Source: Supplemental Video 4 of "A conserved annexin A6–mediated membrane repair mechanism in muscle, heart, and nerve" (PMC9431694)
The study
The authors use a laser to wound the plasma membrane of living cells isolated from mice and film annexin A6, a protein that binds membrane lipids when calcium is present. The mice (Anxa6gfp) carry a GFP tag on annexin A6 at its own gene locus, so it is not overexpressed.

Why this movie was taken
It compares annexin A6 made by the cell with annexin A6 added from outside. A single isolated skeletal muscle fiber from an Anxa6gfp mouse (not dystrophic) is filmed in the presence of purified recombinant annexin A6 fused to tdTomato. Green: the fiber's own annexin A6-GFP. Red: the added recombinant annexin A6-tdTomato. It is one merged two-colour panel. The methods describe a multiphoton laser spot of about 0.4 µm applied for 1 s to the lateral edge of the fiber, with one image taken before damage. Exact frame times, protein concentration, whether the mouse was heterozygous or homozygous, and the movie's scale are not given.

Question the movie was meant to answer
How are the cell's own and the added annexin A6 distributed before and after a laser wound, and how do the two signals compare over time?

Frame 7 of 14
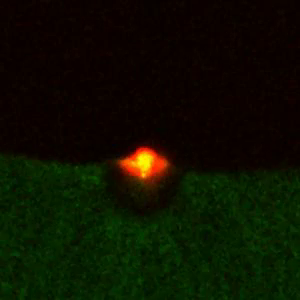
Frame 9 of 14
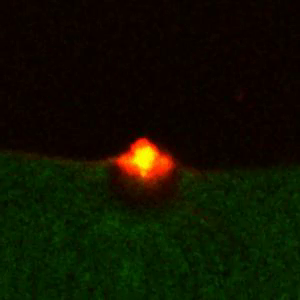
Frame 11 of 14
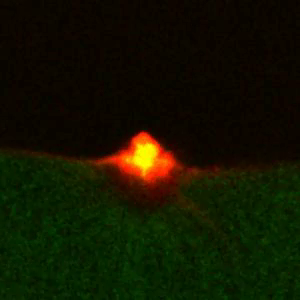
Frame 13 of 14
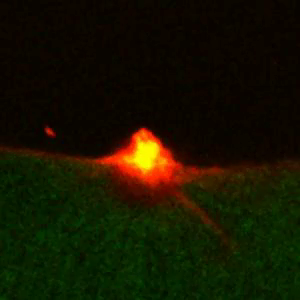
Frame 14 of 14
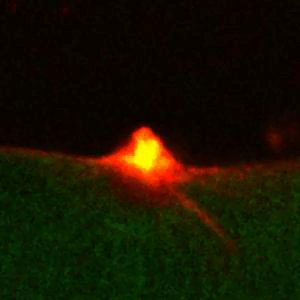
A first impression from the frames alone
An oblique annexin A6-tdTomato line brightens along a nearly fixed path from the lesion. Seen: faint patches at frame 9 already lie along much of the later course, then become a continuous straight line, clearest in frames 12 to 14, with no matching GFP. Its far end moves little, so brightening in place may explain more of the change than advance of a tip; this revises my earlier emphasis on lengthening. The cross-bands do not share its direction. Inference: a pre-existing structure may gradually expose lipid or become reachable by bath protein. Candidates are a surface crease, a remnant axon, capillary or adherent cell process, a longitudinal tear, or internal membrane. Missing GFP argues against a high-calcium membrane facing sarcoplasm that has free access to the fiber's own protein.

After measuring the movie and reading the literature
A one-sided annexin line beside a muscle wound
In one filmed muscle fiber, annexin A6 added to the bath slowly lit up a single straight line running obliquely from a laser wound, at about the time the fiber's outer edge also lit up and with no detectable build-up of the fiber's own annexin; what the line is made of was not tested.

First, the limits. This is 1 line in 1 fiber; the one other comparable movie, Movie 5, has none. No z-stack, membrane dye or marker exists, so what the line is, and why it brightens, are untested.

A laser wound in a muscle fiber is quickly covered by a cap of annexin A6. Here added red annexin A6 also does something later: from frame 8 or 9 the outer edge of the fiber turns red, and a single straight line appears running obliquely from the wound across the fiber on the right. The line is real. It stands 8 standard deviations above random lines in frame 9 and about 35 in frame 14, while a mirror-image line on the left stays at noise.

The first reader was largely right that it brightens along a fixed path. From frame 10 its end lies 60 to 80 px along the fitted axis, and the next 20 px never rise although the base becomes about five times brighter. Against this, the outer part gains relative to the base, and spread before frame 10 would be undetectable. Green at the cap's proportion would have been found and was not; weaker green is not excluded.

Two steps in the interpretation need correcting. Missing GFP does not separate this line from the fiber's own surface: the edge also turns red without an obvious green rim, though that rests on point readings. And the cross-bands do not simply run another way. They fan towards the lesion, and near the line lie roughly 18 degrees from it, a weak measure.

My best explanation, at 45%, is a crease or ridge of the fiber's own surface that becomes annexin-binding at about the time the edge does. Against it, the line lags the right edge in frames 10-11, the left edge follows another course, and no crease is visible beforehand. An adherent strand is possible: frame 1 holds a small oblique strand at the edge, but the jump after frame 1 prevents matching. A bent T-tubule row or a tear also remain.

The passages read and all supplement legends do not mention the line. Figure 7A shows a very similar cap without it. Figure 7D shows unremarked FM 4-64 streaks from a lesion in a BSA control, so linear dye features near wounds are not unique to annexin. The nearest opened result is annexin A6 moving along the sarcolemma to the cap in human myotubes (PMC8877144). What is left as new is one line in one fiber: a modest, probably structural, curiosity.

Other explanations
1. Adherent strand (axon remnant, capillary or cell process), 20%. For: frame 1 has a small oblique strand at the fiber edge in both channels, sloping down-right by roughly 55 degrees, x about 131-139; in Movie 6 a side neurite next to the cut stump turns red late. Against: the frame-1 strand is about 12 px tall, cannot be registered to the later line, and no strand is seen beyond the edge.
2. Internal membrane open to the bath, such as a T-tubule row bent towards the wound, 18%. For: cross-bands fan towards the lesion, and local band direction near the line is about 60 degrees, 18 degrees from the line (coherence only 0.49, no null run). T-tubules open to the outside (established knowledge). Against: one line only, 9 px wide, straight, with no parallel neighbours lit 20 px away.
3. Tear or crack running from the wound, 10%. For: it points to the lesion. Against: no GFP at cap proportion along it.
4. Active extension of a protrusion, 5%. For: distal part catches up and frames 8-9 are ambiguous. Against: end fixed from frame 10.
5. Noise, bleed-through, compression or drift, 2%: excluded by null lines, mirror line and saturation check.

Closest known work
Nearest opened, other than the source: PMC8877144 (passages): ANXA4 and ANXA6 are recruited in a wave-like motion along the sarcolemma to the cap in human myotubes. Same protein family member and membrane; differs in being expressed inside the cell, moving towards the wound. PMC9431694 (source, passages opened): added annexin A6 binds PS and marks wounded fibers; only caps and blebs are reported. PMC7409186 (abstract only): AnxA6-GFP recruited to the cap. PMC5031802 (abstract only): PS is sorted from adjacent sarcolemma to the patch in zebrafish. Left as new: only the description of one oblique line labelled by added annexin A6 in one fiber.

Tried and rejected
Pre-existing line in averaged frames 4-7, red and green: none visible. Green along the line: none above random lines, though injected signal is recovered. Mirror line: none. Registration of frame 1 to later frames, to match the small strand: unreliable. Repeat in other movies: none. Searches for nerve or capillary remnants on isolated fibers and for T-tubule or PS labelling gave no match.

